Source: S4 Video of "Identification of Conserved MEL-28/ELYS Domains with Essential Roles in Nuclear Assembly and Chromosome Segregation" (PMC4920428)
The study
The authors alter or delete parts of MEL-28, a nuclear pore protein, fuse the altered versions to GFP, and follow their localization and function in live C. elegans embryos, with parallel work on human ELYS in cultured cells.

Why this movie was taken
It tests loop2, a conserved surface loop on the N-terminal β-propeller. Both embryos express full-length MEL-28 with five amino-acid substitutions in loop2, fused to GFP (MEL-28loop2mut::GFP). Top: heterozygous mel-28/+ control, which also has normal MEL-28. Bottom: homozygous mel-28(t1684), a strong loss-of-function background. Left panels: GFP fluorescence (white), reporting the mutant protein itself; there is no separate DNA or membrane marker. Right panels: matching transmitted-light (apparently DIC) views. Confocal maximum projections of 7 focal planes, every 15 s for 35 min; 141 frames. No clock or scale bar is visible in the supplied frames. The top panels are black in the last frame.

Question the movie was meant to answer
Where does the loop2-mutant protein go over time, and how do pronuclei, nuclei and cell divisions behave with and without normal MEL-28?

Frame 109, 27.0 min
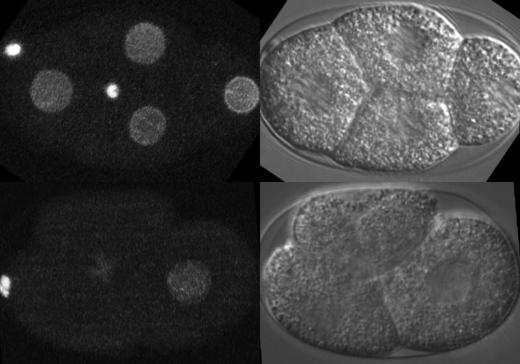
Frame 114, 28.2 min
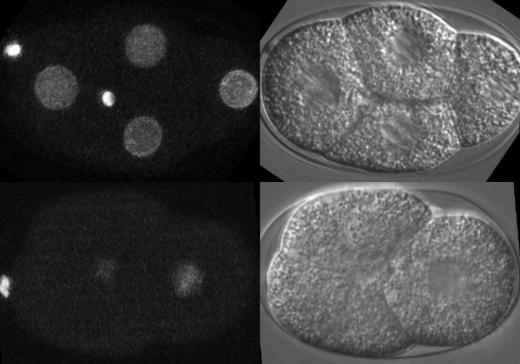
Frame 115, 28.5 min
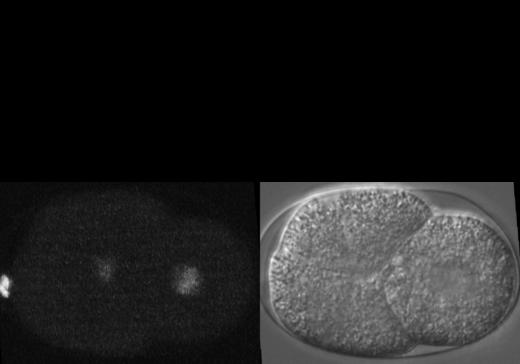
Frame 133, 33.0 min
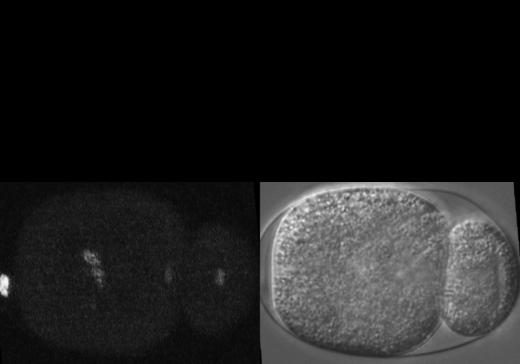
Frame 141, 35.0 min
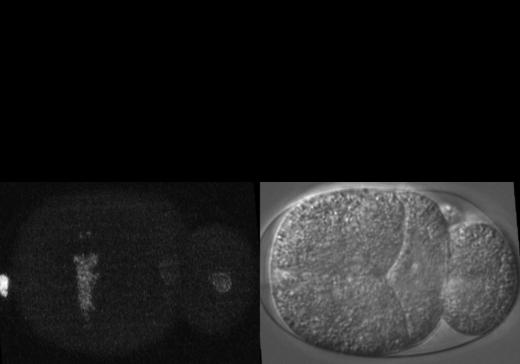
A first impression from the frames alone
One unsegregated chromatin mass seems to re-form envelopes, condense again and stretch across two cells. Seen: after AB cleaves (24-25 min) a single ragged patch stays near the cleavage plane. It becomes two joined ring-like lobes at about 31 min, a lumpy strand at 33 min, and by 35 min a long bright bar crossing the position of the ABa-ABp boundary, with faint specks beyond its ends. Inference: a shared chromatin mass may pass through a further cycle of envelope formation and condensation, then be pulled by spindles in both daughters. This would mean the division cycle continues around chromatin that is never partitioned or housed in a full nucleus. Projection could superimpose separate masses, and the membrane is not labelled.

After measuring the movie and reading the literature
Undivided chromosomes straddle two daughter cells
In one worm embryo lacking normal MEL-28, maternal chromosomes that failed to separate stay near the wall between two daughter cells, take on a patchy ring-like look, and eleven minutes later brighten into one long bar that seems to lie across both cells.

What cannot be tested here comes first. The movie has no DNA, membrane or tubulin marker, no z-stack, and stops as the bar appears. There is one loop2mut homozygote (1 of 1), and the full sequence recurs in none of the three other movies opened.

What is seen is clear. The two egg-derived chromosome sets share one AB metaphase plate and never visibly separate; as AB furrows the plate shortens to one patch near the cleavage plane. GFP on it reaches a trough at 27.5 min, rises fivefold by 31.5 min as ring-like lobes, dips at about 33.5 min, then triples in 45 seconds into a continuous bar about 13 um long. Polar body and EMS/P2 signals are steady during the surge, so gain or display does not explain it.

Measured by halves, the dip is not shared. The lower half falls from 8,838 to 1,240 while the upper half keeps its signal and rounds into a ball; in the last three frames signal then shifts from upper to lower. This counts against a simple loss and reload of the whole mass. It leaves two readings: the halves are out of step, or chromatin moves across the boundary or the imaged slab.

I still favour a further envelope and condensation round on bridged chromatin (60%). One cycle earlier in this embryo GFP left the pronuclei and reloaded on the plate. In S10, a different mel-28 mutant, paired rings form at the AB daughter boundary about 6 minutes after anaphase, then drawn-out chromatin; but there it stays in two pieces with no surge. In the S9 control two round nuclei separate.

Whether the bar crosses two cells is open (55%). A faint DIC line at y about 90-93 meets a bar spanning y 71-139, and the paper's single-section inset is continuous across that level. But the furrow notch smooths out at 29-33 min, and the paper counts regression in 6 of 16 such embryos. Spindle pulling is untested.

Fig 3A prints this last frame as a severe segregation defect; Figs 4B and 6 show related bridges; S3 Fig adds nothing on it. Persistence of bridges into the next C. elegans division is known (PMC5820297). What remains new is the intermediate sequence, in one embryo: a new case of a known kind.

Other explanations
1. Furrow regression: the bar lies in one AB-derived cell. For: notch smooths at frames 115-133; paper reports regression in 6 of 16, printed as 37%. Against: a line at the right level at 136-141, possibly a partial furrow. About 35%.
2. Two masses overlaid in projection. For: two lobes at frames 129-132. Against: one component at AB exit; single-section inset continuous. About 10%.
3. Chromatin moving into the 7-plane slab or sliding across the boundary gives the late changes. For: lower half vanishes then returns while the upper half persists, and signal shifts sides at 139-141. Against as sole cause: the total triples while neighbours stay steady. About 20% as main cause of the surge.
4. The rings are curled chromosomes or lobes, not envelope. The GFP labels both. Against: S10 shows clear rims at the same stage. About 25%.
5. Display, saturation or bleaching artefact: not supported.

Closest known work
- PMC5820297 (LEM-3; opened, passages): nearest outside paper. C. elegans chromatin bridges persist into the next cell division in lem-3 mutants (12/12 with 10% mcm-7 RNAi; 14/14 with 100%). Same: unresolved chromatin shared by daughters enters another division. Differs: bridges caused by replication or condensin loss, histone marker. Left as new: a mass with no visible AB segregation, seen with MEL-28 GFP, in one embryo.
- PMC4920428 (source; opened): same embryo and endpoint; intermediate steps not described.
- PMC4521082 (opened, passages): mcm-7 RNAi gives massive bridges and a 'cut' phenotype in the first division; later envelope cycle not covered in the passages read.
- PMC3887534 (opened, passages): introduction summarises mel-28 RNAi defects in condensation, congression, segregation and envelope, citing 2006 papers I did not open.
- PMC2851613 (abstract only): HeLa bridges and micronuclei carried about one cycle and into mitosis.

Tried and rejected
- My first version said the whole mass lost and regained GFP, and that the halves cycled nearly together. Measuring the halves separately showed that only the lower half dips; withdrawn.
- My first version matched S10 by bright chromatin at about 12 min. Measured, S10 has no surge and two components; narrowed to rings and bridges. S10 also has near-zero frames (409, 433, 481), so its totals are affected by detection or focus.
- Gain, saturation or repeated-frame artefact: not supported.
- DIC drift by cross-correlation: zero throughout, probably dominated by fixed panel edges; not used.
- Boundary in GFP background: not resolved.
- Specks: real above cytoplasm, but poles and chromosome fragments fit equally.
- S7: too late in development.
- Literature searches on mel-28, kinetochore-null, lamina and bridges found no nearer match by title and opening.

